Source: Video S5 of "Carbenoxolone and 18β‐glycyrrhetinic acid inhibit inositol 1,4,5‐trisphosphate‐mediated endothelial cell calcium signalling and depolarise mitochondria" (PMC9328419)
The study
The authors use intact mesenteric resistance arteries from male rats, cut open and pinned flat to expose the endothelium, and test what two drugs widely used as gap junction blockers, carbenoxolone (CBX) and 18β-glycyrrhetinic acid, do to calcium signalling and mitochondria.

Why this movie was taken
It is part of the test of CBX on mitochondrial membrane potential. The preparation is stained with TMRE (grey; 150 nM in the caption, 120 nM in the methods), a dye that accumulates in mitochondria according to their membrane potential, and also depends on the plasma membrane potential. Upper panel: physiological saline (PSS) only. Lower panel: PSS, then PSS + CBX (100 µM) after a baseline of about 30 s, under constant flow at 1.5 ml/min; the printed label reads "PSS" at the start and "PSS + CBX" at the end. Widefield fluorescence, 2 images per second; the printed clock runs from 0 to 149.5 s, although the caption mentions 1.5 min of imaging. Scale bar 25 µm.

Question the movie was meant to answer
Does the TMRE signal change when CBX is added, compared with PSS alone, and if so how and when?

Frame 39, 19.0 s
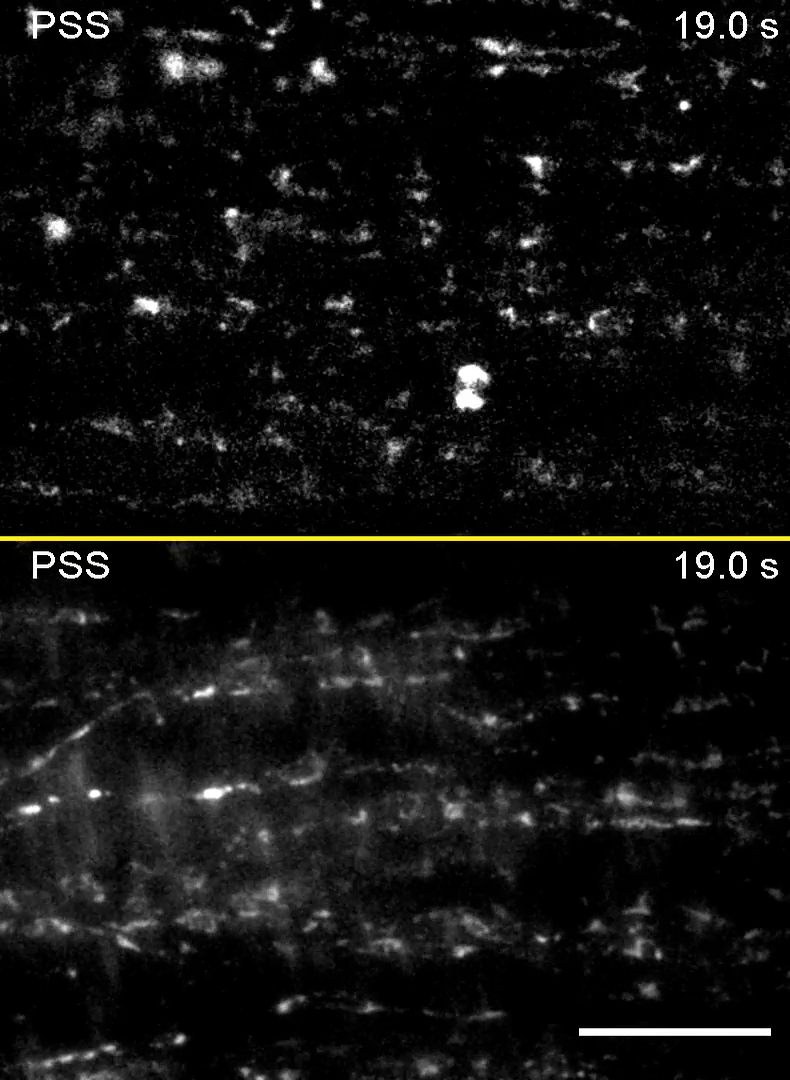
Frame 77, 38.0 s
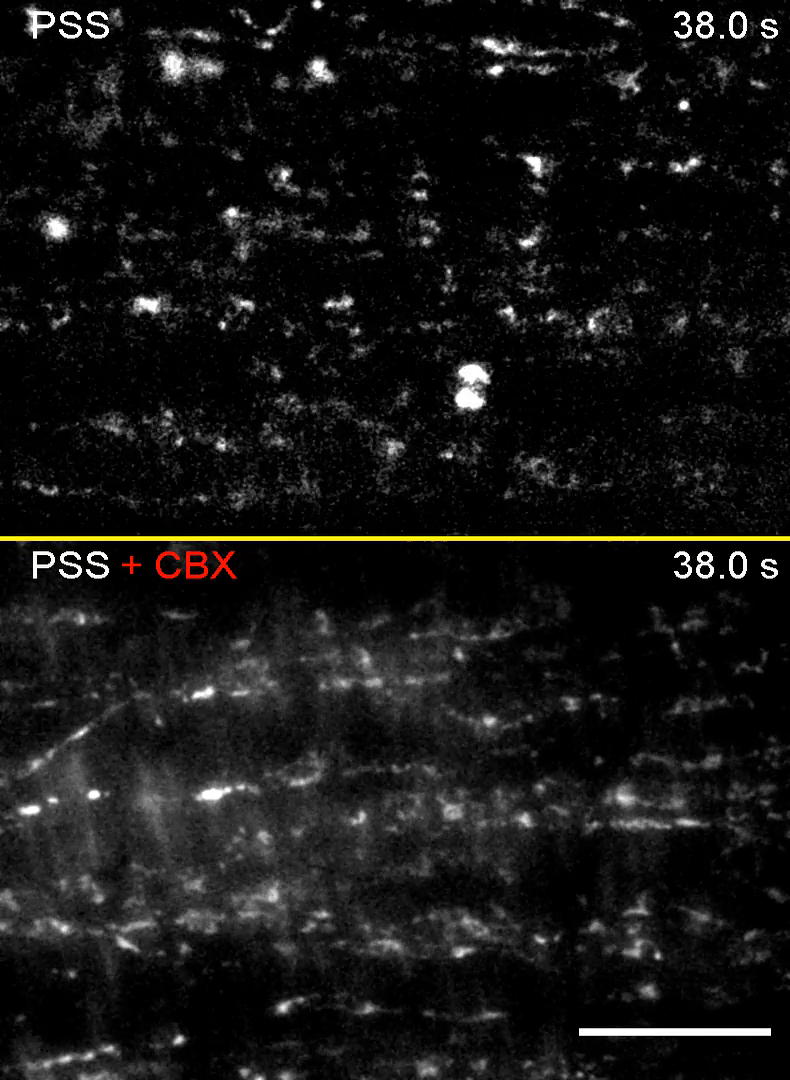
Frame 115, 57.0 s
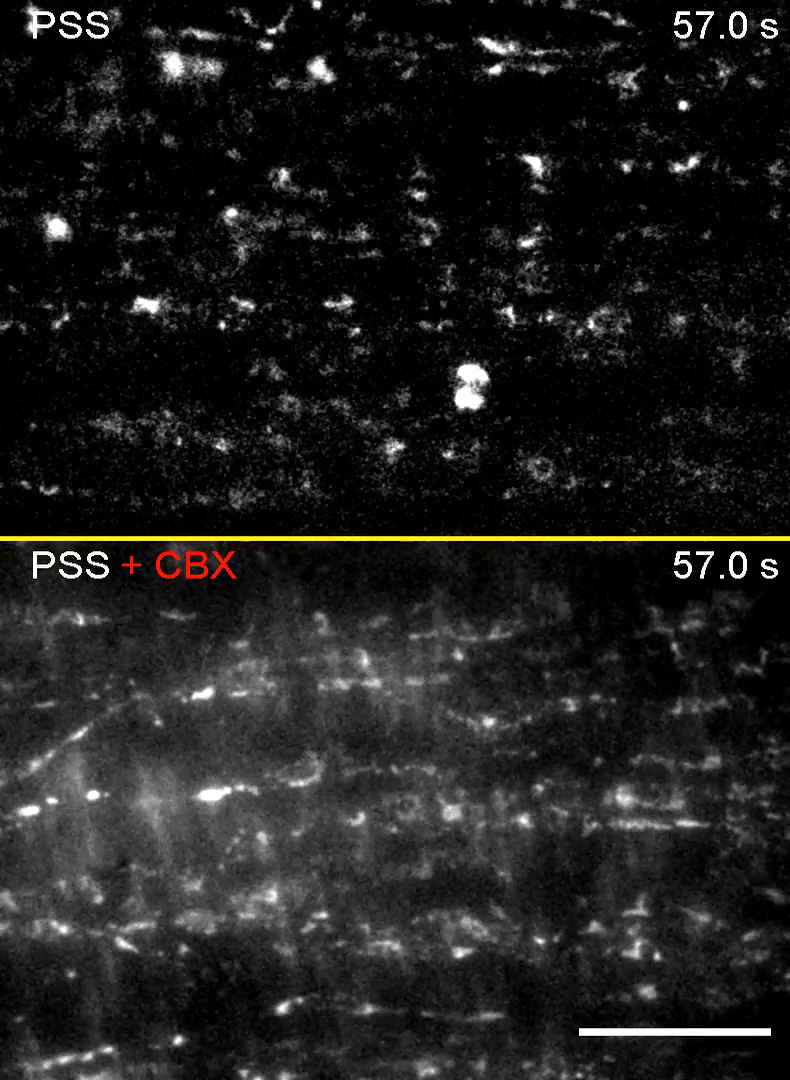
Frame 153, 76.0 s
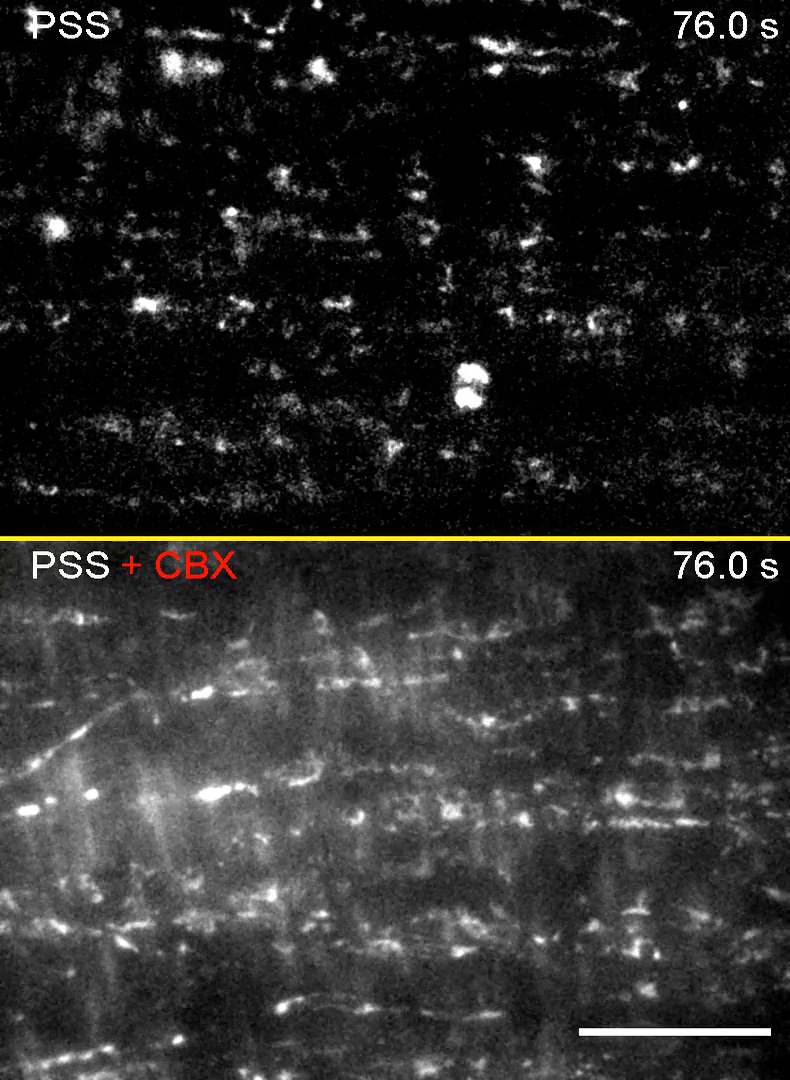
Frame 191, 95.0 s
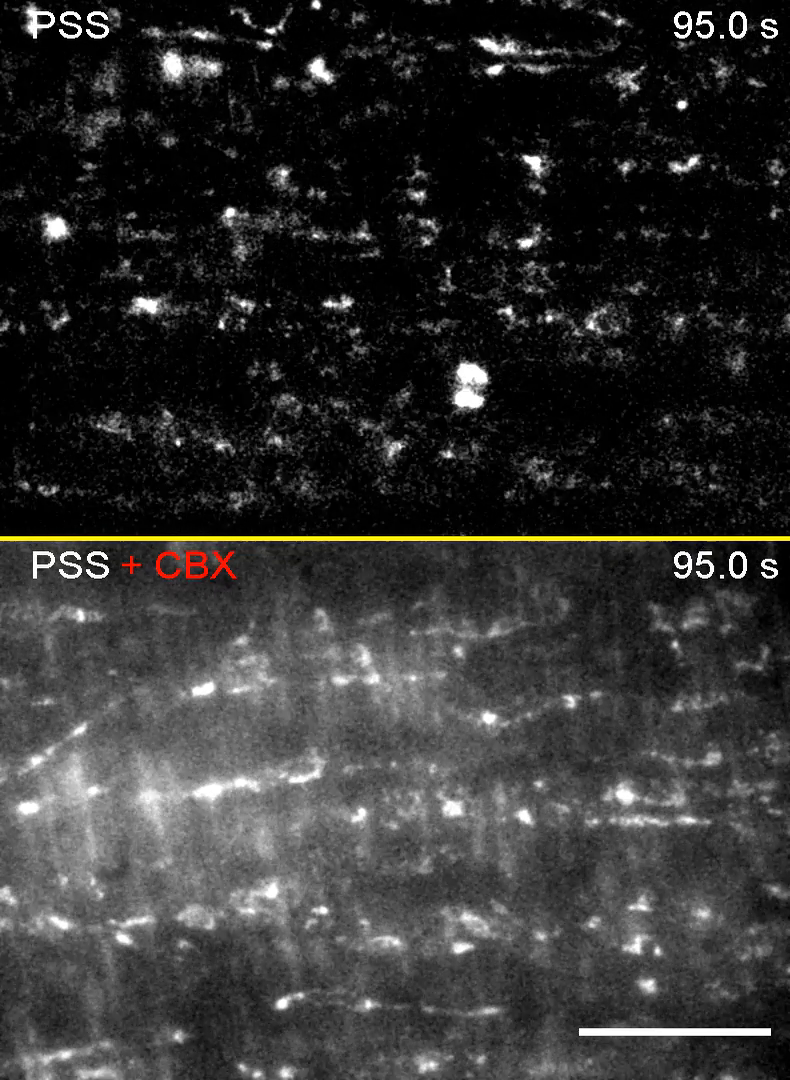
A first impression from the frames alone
Diffuse TMRE-channel signal climbs for about 50 s while endothelial mitochondria keep their dye. The frames show the gaps between mitochondria brightening after the label change, while rods and threads stay sharp until about 80 s. Earlier notes measured no loss of mitochondrial contrast in this period and a slower haze rise once mitochondria faded. Simple release from the visible mitochondria predicts the opposite order. Carbenoxolone's chromophore absorbs in the ultraviolet, so strong fluorescence of the drug itself in a TMRE channel is chemically unlikely, though an impurity or additive is possible. Remaining guesses are early release of quenched dye, dye gained by smooth muscle below, plasma membrane hyperpolarisation, or TMRE freed from chamber and tubing surfaces by this amphipathic drug. A whole-field rise in TMRE could be misread as hyperpolarised mitochondria.

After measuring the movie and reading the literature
Haze rises before mitochondria lose their dye
In this one recording an even glow in the dye channel starts to rise at about the time carbenoxolone is added and grows for about 50 seconds while 291 of 300 tracked mitochondria keep their signal, so the early glow is probably not simple dye loss from them; its source, bathing solution or deeper tissue, is untested.

No test available here can name the source of the haze: an empty TMRE-exposed chamber, unstained tissue, low dye and confocal sections are all missing, and there is one CBX recording. What follows concerns timing only.

The timing is clear. Light between mitochondria begins to climb at about 25-30 s, around the printed label or a few seconds before it, and unclipped gaps go from 32 grey levels at frame 61 to 87 at frame 151. By frame 151 only 9 of 300 tracked mitochondria had been lost; 77 were lost by frame 191 and 230 by the end, against 8 of 285 in saline. The slight brightening of mitochondria beforehand is mostly shared by saline (+19% against +10%), so it is not good evidence of a drug effect.

The first reader was therefore right that simple release from the visible mitochondria predicts the opposite order. The haze also slowed during the loss in 47 of 50 tiles, and by frame 160 it exceeded the in-focus mitochondrial signal 3.5-5.3 fold, depending on background definition. Quenching could hide a larger dye store, so release is unlikely rather than excluded. Two searches for local haze around mitochondria found nothing, but the halo version also missed the late loss, so I do not count them.

The haze is added to black gaps and bright areas almost alike, and starts nearly together across the field. This suits light from the bath or from out-of-focus wall. Against a bath source, Methods put TMRE in every perfusate, and Fig S1 shows no red background with drug, at an insensitive scale. In favour of a tissue share, smooth-muscle-like stripes gained about 47% contrast by frame 151. Bath and wall cannot be separated here. Membrane hyperpolarisation is a poor fit.

Cautions: the panels are clipped at black (30-36% of pixels below, 65% in saline), the saline panel brightens too, and a 3-4 pixel vertical drift overlaps the late loss.

The paper reports the diffuse endpoint as 'smearing' of mitochondrial dye into cytoplasm; Fig 9b,c show it but plot no background. Its example trace falls within about 20 s of drug, earlier than every typical loss in this movie, though it need not be the same recording. Late depolarisation is not challenged, and isolated liver mitochondria agree. What remains new is an order of events in one recording: early smear alone should not be read as release from endothelial mitochondria.

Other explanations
1. Smooth muscle or deeper wall (dye gain, or unquenching as deep mitochondria depolarise), about 30%. For: smooth-muscle-like vertical stripes gained about 47% contrast by f151 (0.57 to 0.84), beginning about when the haze does; deep cells give haze in widefield. Against: haze in the same pixels rose about fourfold, and drug from the lumen should reach endothelium first. Stripe identity is by orientation only.

2. Early release of quenched dye from visible endothelial mitochondria, about 12%. For: 120-150 nM TMRE may be partly quenched, and mitochondria brighten 19% against 10% in PSS. Against: needs several-fold unquenching with little loss of contrast, and haze slows during the real loss. The local halo test cannot exclude it.

3. Plasma membrane hyperpolarisation, about 4%. Predicts roughly proportional gain of cell and mitochondrial signal; the veil is nearly equal in black gaps and bright areas. Fig 9c, high K+, still ends in diffuse cell-shaped signal, but shows no early background and is background-subtracted.

4. Focus, gain or bleaching, about 4%. Most mitochondria keep contrast to f151, contrast does not scale with haze, noise follows brightness. Late vertical drift overlaps the mitochondrial loss and may exaggerate it.

5. Carbenoxolone's own red fluorescence: unlikely from its chemistry (established knowledge), not visible in Fig S1; impurity untested. Included in the solution-borne share.

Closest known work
Nearest: PMC9328419 (source; passages opened). Same: diffuse TMRE endpoint with CBX. Different: it attributes the smear to dye leaving mitochondria and does not describe haze preceding loss. What is left as new is only that order in time, in one recording.
PMC6341391 (passages opened): same laboratory and tissue, TMRE 120 nM; CCCP gave rapid loss of punctate stain and a 65.5% fall in 5 min, control +5.1% in 5 min. No early haze in the passages read; its Fig S1 was not seen.
PMC6891240 (passages opened): same tissue, 60 nM TMRE, hydrogen peroxide lowers TMRE; no haze in the passages read.
PMC8549702 (passages opened): carbenoxolone lowers potential and favours permeability transition in isolated rat liver mitochondria; supports the late loss only.
PMC10627182 (passages opened): different potential dye, not close.
PMC3587568 (search opening only): mitochondrial and non-mitochondrial responses at micromolar TMRM; not opened.
Fluorescence increase on unquenching of such dyes is established knowledge; my searches gave no direct match.

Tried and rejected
Duplicate or spliced frames: none flagged. Display offset or gain: not supported. Travelling front: not seen; 13 of 14 tiles start f56-63. Smooth-muscle stripes as the whole haze: +47% contrast against about fourfold haze. Local release around mitochondria: no halo found early (near-minus-far median under 0.8 grey, 164 of 276 sites positive at f156) but none found during late loss either (74 of 203 events), so this assay lacks sensitivity and is dropped as evidence. Mitochondrial brightening as a drug effect: mostly shared by PSS, so dropped. S3/S4 backgrounds: no usable test. Exponential kinetics: not constrained.

